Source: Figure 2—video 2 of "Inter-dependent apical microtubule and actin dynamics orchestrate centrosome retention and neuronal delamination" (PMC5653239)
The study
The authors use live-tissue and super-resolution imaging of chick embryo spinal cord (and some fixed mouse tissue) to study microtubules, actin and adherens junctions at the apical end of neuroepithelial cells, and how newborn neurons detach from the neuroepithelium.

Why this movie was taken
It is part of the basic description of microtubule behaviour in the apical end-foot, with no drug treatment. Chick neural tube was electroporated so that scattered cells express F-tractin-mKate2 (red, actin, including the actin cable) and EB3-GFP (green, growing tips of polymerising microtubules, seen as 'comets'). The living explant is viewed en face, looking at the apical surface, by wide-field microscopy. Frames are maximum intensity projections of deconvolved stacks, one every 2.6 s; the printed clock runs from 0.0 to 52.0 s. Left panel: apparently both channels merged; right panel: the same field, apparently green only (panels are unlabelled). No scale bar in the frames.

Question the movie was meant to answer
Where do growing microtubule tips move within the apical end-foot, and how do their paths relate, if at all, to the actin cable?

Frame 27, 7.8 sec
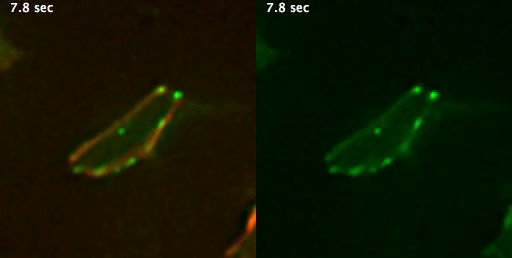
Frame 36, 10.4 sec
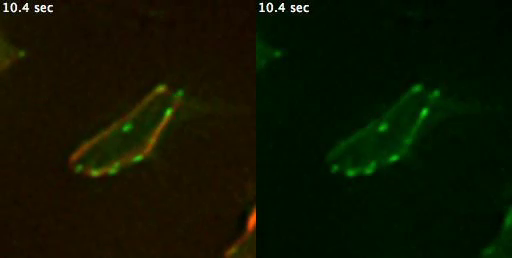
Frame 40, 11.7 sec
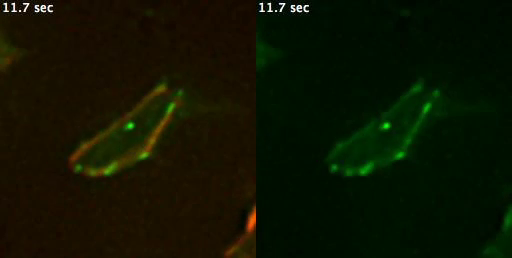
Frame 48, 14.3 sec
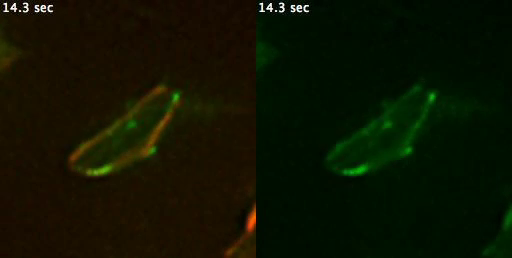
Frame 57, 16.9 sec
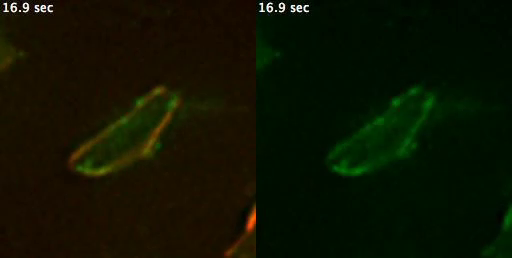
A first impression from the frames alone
Interior tips repeatedly emerge at one site and take the same slow heading, and a faint EB3 patch remains there. Seen: an interior punctum appears at 7.8 s and another at 37.7-39.0 s at almost the same place. Both move slowly toward the narrow end and fade almost in place after a short advance. In the last frames (about 45-52 s) a weak diffuse EB3 patch is again visible close to this region. Known: the centrosome in these cells is apical and nucleates microtubules. Inference: a fixed site may lie just below the focal range (centrosome or non-centrosomal minus-end anchor), or one microtubule may regrow repeatedly along the same path. The repeated heading, not only the repeated place, favours rescue on an existing lattice or a pre-set track over radial nucleation.

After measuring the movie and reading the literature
Two growing microtubule tips share one start point
In one chick spinal-cord cell, two growing microtubule tips appeared about 30 seconds apart at nearly the same spot and moved roughly the same way before fading, but two events in one cell cannot show whether this is a fixed starting point, one microtubule regrowing, or coincidence.

The deciding tests cannot be run here: this cell carries no centrosome or minus-end marker, no microtubule lattice label and no depth information. What follows concerns 2 matching events among 7-8 tracked interior starts in one cell.

Both events are real. A spot absent at 6.5 s is bright at 7.8 s, travels about 13 px toward the narrow end and fades near where it stopped. A second appears at 37.7-39.0 s, 3-4 px from the first start, travels about 8 px, stalls and fades after 45.5 s. The local rim moved less than 0.4 px. Headings are 24 and 12 degrees with overlapping intervals, and speeds are 2.6 and 1.8 px/s, below the clearest rim comets. The file steps 1.3 s per image while the legend says 2.6 s, so absolute speeds are uncertain.

How surprising is the match? Place alone would be matched by chance in 20-36% of random layouts with 7-8 starts. Place and heading within 12 degrees would be matched in 3-6%, or about 0.5% if only three bright starts are counted. This is suggestive, but the pair was chosen after looking and the counts decide the answer. A third comet with a similar heading starts about 14 px away, so the heading may be general to that side of this elongated cell.

The faint patch does not simply remain. It falls at 46.8 s and returns at 50.7 s. Its rise over the quiet period is unusual (1.5% of matched pixels) but its rise over the early period is not (13%).

The first reader favoured regrowth because the heading repeats. Headings alone agree within 12 degrees in 9% of track pairs in the centrosome-marked cell, where growth is radial, and in 10.5% here. A repeated heading therefore does not single out regrowth, though the joint result does not count against it. The two paths are 1-3 px apart, too close to the resolution limit to say whether they are one path.

A typical bright centrosome is not seen at the site: 0.95-1.25 of surroundings between events, against 1.3-3.1 in 31 of 31 images of the one marked cell. The stack is only 5-8 sections of 0.5 um, so one just outside it remains possible.

The paper's Figs 2B and 2D show the first spot unmarked. Fig 9E reports fewer comets after centrosome damage, so a centrosomal source is the ordinary expectation. I put a common site, centrosomal or not, at 50%; coincidence at 25%; regrowth at 20%; artefact at 5%.

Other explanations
COINCIDENCE (about 25%): FOR, place alone is expected in 20-36% of random layouts with 7-8 starts, and the pair was picked afterwards. AGAINST, place plus heading is rarer: 3-6% within 12 deg, 5-10% within 24 deg.
ONE MICROTUBULE REGROWING, OR A FIXED TRACK (about 20%): FOR, place and heading agree jointly beyond simple chance and event 1 slips back as it fades. AGAINST, headings agree within 12 deg in 9% of track pairs in the radial, centrosome-marked cell and 10.5% in this cell, so a shared heading alone does not single out rescue; paths are 1-3 px apart, close to the resolution limit, so a shared path is neither shown nor excluded. EB3 cannot show a shrinking end or a surviving lattice.
OPTICAL OR DISPLAY ARTEFACT (about 5%): drift, repeated frames and compression blocks checked; spots are bright and last several distinct images.
MOTION IN DEPTH: compatible with all of these and untestable in a maximum projection. An oblique tip would look slow.

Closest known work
PMC5653239 (source; passages and figures opened) is the nearest: same cells and probe, many comets leaving one centrosome. Left as new: only that 2 of 7-8 interior comets in one unmarked cell shared an off-centre start and heading.
PMC7280784 (CLASP and microtubule repair; passages opened): microtubules regrow at a cut or rescue along the lattice in reconstitution. Same idea as the regrowth rival; no tissue comets.
Search abstracts only, not opened: PMC13229199 (damage sites promote rescue), PMC8606533 (EB3 and growth variability in cultured cells), PMC7954811 (CAMSAP3 and non-centrosomal microtubules in epithelia). The abstracts returned by the searches did not describe this pattern; the search matches only titles and abstracts.

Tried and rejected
Drift as the cause of the match: local rim shift at most 0.35 px. A steady EB3 focus at the site: not found. 'Patch remains': rejected, it dips and returns. Place-only clustering: not significant with 7-8 starts. 'Heading is uninformative', my own first reading: weakened, since the joint place-and-heading test gives 3-6%. Opposite comet as proof of a shared source: not kept, it runs along the rim. Other cells in Fig 2 video 3: too small and covered by trails. First video 4 projection failed and was redone.

